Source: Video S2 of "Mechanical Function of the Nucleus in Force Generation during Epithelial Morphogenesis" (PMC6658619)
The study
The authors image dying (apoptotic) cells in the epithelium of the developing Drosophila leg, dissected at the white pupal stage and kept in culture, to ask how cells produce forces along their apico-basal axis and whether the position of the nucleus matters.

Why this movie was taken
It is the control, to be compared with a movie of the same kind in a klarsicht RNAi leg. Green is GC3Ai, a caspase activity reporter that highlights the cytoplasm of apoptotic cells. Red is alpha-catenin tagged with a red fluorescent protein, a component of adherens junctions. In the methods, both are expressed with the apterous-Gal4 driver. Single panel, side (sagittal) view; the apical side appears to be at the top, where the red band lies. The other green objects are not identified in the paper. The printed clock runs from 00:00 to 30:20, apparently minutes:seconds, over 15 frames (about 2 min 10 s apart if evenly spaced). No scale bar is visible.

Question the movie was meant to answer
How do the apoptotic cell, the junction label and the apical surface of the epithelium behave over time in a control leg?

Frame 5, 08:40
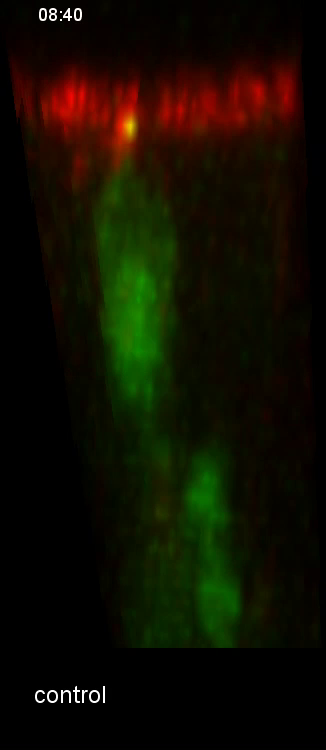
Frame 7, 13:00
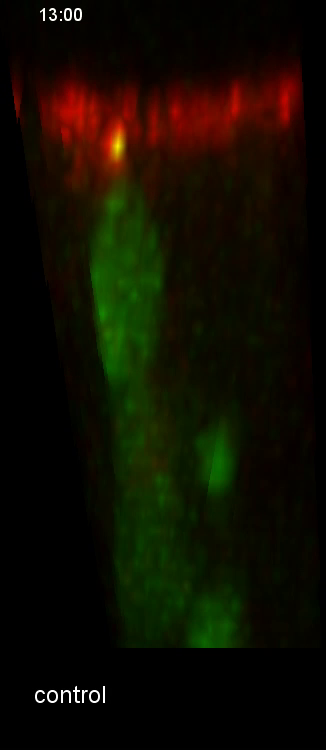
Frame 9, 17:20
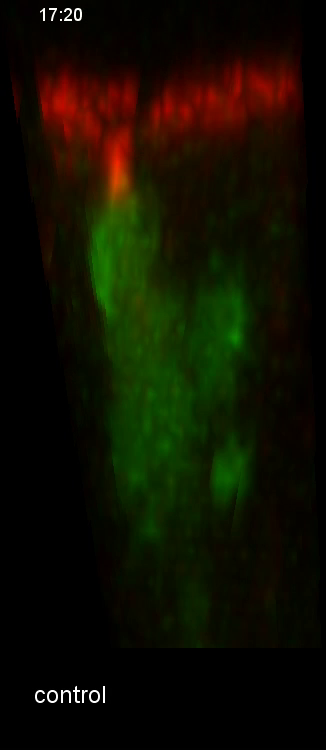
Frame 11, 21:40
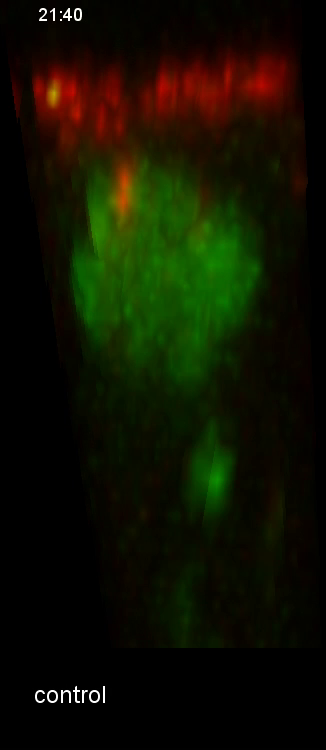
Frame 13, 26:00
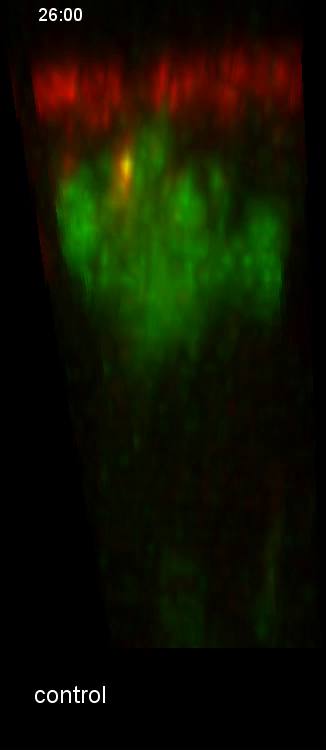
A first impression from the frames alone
The apical pull peaks and fades as the basal tail withdraws. Frames: the alpha-catenin patch starts to sink at 13:00 and draws the band into a V only at 15:10. By 15:10 the basal end of the GC3Ai column has faded. It is higher at 17:20, as one arm of the V recovers, and the column then collapses into a mass beneath the junctions by 21:40. Knowledge: a pull along the cell needs a hold at both ends, and dying cells in this leg are reported to detach basally first. Inference: losing the deep hold may end the pull, turning a cell that pulls its neighbours down into one that collapses upward. The reverse order, and material entering the view, remain possible. One cell at about 2 min spacing cannot settle the order.

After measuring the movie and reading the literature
Dying cell's foot leaves as pull fades
In one control fly-leg cell, a dent in the tissue surface flattens over the same few minutes as the lower part of the dying cell's stained body moves up; the paper already draws these stages, and the movie cannot show that losing the foot is what ends the pull.

The sequence is there, in one cell. What cannot be run comes first: no movie here has a basal adhesion label, or shows both a dip and the cell's basal end a second time, so the proposed cause is untested.

What is seen: beside the dying cell's apex, the right side of the junction band lies 16 +/- 2 px deep for six frames, 34 px at 15:10, 28 px at 17:20 and 8 px at 19:30, in all nine analysis settings. The left arm is within noise. The alpha-catenin patch sinks between 13:00 and 15:10 and does not come back; it is the neighbours that recover. The deep green edge rises through y 597, 536, 457 and 397 from 15:10 to 21:40, far more than the drift, while total green rises.

The order is the crux. The dip is half recovered at frame 8.6-9.3, the tail half withdrawn at 9.3-9.4. They coincide, with the dip if anything slightly ahead, by less than one frame interval. That does not favour loss of the foot as the trigger, though withdrawal starts outside the view.

Other evidence is indirect. Talin loss stops most cells from denting the surface, and cutting the myosin cable releases the surface within 25 s, so a hold and a tether are needed. Neither shows which one fails naturally. In Video S1 the dip falls to about half by 07:00, while a deep gap between patch and band appears only at 12:15, so full apical detachment seems too late to start the recovery; partial separation from 08:45 is possible. In the one talin RNAi cell shown, the lower green leaves without any dip; in the klarsicht cell there is no dip and little shortening.

Most of this is in print. Fig 3F shows this same cell at three times. Fig 1C shows a cell reaching near the basal surface while pulling and lying clear of it when fragmented. Fig 7C draws held, pulling, then detached, and says the force ends when the cell detaches from its neighbours. A later leg paper says the dying cell detaches basally first. What is left is a frame-by-frame overlap in one cell, without a cause. I rate it a real but already drawn sequence with a small open question about its off-switch. Many cells at 10-20 s intervals, with a basal adhesion label and the foot in view, would answer it.

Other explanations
1. Loss of the basal hold ends the pull (first reader), about 20%. For: most talin RNAi cells do not deform the surface (Fig 5G); cutting the cable mid-way releases the surface within 25 s (Fig 6F), so lost tension can flatten the dip quickly. Against: the dip's half-recovery is level with or slightly ahead of the tail's half-withdrawal; the edge is already rising at the deepest dip, so withdrawal may result from contraction; no adhesion label. In the talin RNAi cell the green bottom leaves (y 985 at 8 min to 753 at 12 min, crop at about 1003) with no dip at all, so withdrawal does not need a dip; this is neutral about cause.
2. Apical detachment ends it, about 10%. The Fig 7C legend says the force ends when the cell detaches from its neighbours, which may include basal release. For: the patch stays down while the band rises, clear gap by 21:40. Against: the right arm is back at 19:30 while the patch still touches the band on the left (by eye); in S1 the dip is down to about half at 07:00 and a deep gap (ratio 0.16) appears only at 12:15. Weakness of that S1 test: intermediate gap ratios 0.66-0.69 at 08:45 and 10:30, so partial separation then is possible.
3. Unidentified green material crossing the projected view makes the withdrawal, about 5%. For: the right-hand bodies move in and out. Against: a steady rise over four frames in 9 of 9 settings.

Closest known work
Nearest: PMC6658619 (opened, source): same cell in Fig 3F, same stages in the model; basal end not timed. PMC10372408 (opened, passages; Fig 5A not viewed): same tissue and reporters; the cell contracts, pulls on the apical surface, blebs and fragments, and 'because the cell first detaches on the basal side, the fragments form apically'; does not link basal release to the end of the dip. PMC6288387 (opened, passages): wing disc, nucleus moves apically with a contracting actin bundle, apical detachment, then basal delamination; no dip timing in the passages. PMC6609679 (opened, passages): Snail-expressing leg cells dip the surface transiently before delaminating; different process. Monier 2015 and Schott 2017 were not opened. Left as new: only a frame-by-frame overlap of dip recovery and basal withdrawal in 1 cell.

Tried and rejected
Largest green object as column length: merged with the right-hand bodies, replaced by an axial window. Peak-per-column band tracing: jumps onto the patch. Central-column dip: contaminated by patch and band gap (false peak at f11); right flank fails at f15, so f1-14 used. Neck ratio in the main movie: too noisy before f11. Green bodies as drift markers: they move and merge. My earlier statement that both RNAi columns clearly shorten is withdrawn for klarsicht: its main body barely moves (bottom at threshold 80 about 540 throughout) and at 40% of its own maximum goes from about 570-590 to 520 px late, while the cell brightens. In the talin movie a band centroid over the patch region falls 274 to 310 px, which could look like a dip, but the flanking upper edge shows none beyond noise; the patch is the likely reason. Bleaching and drift: not supported.

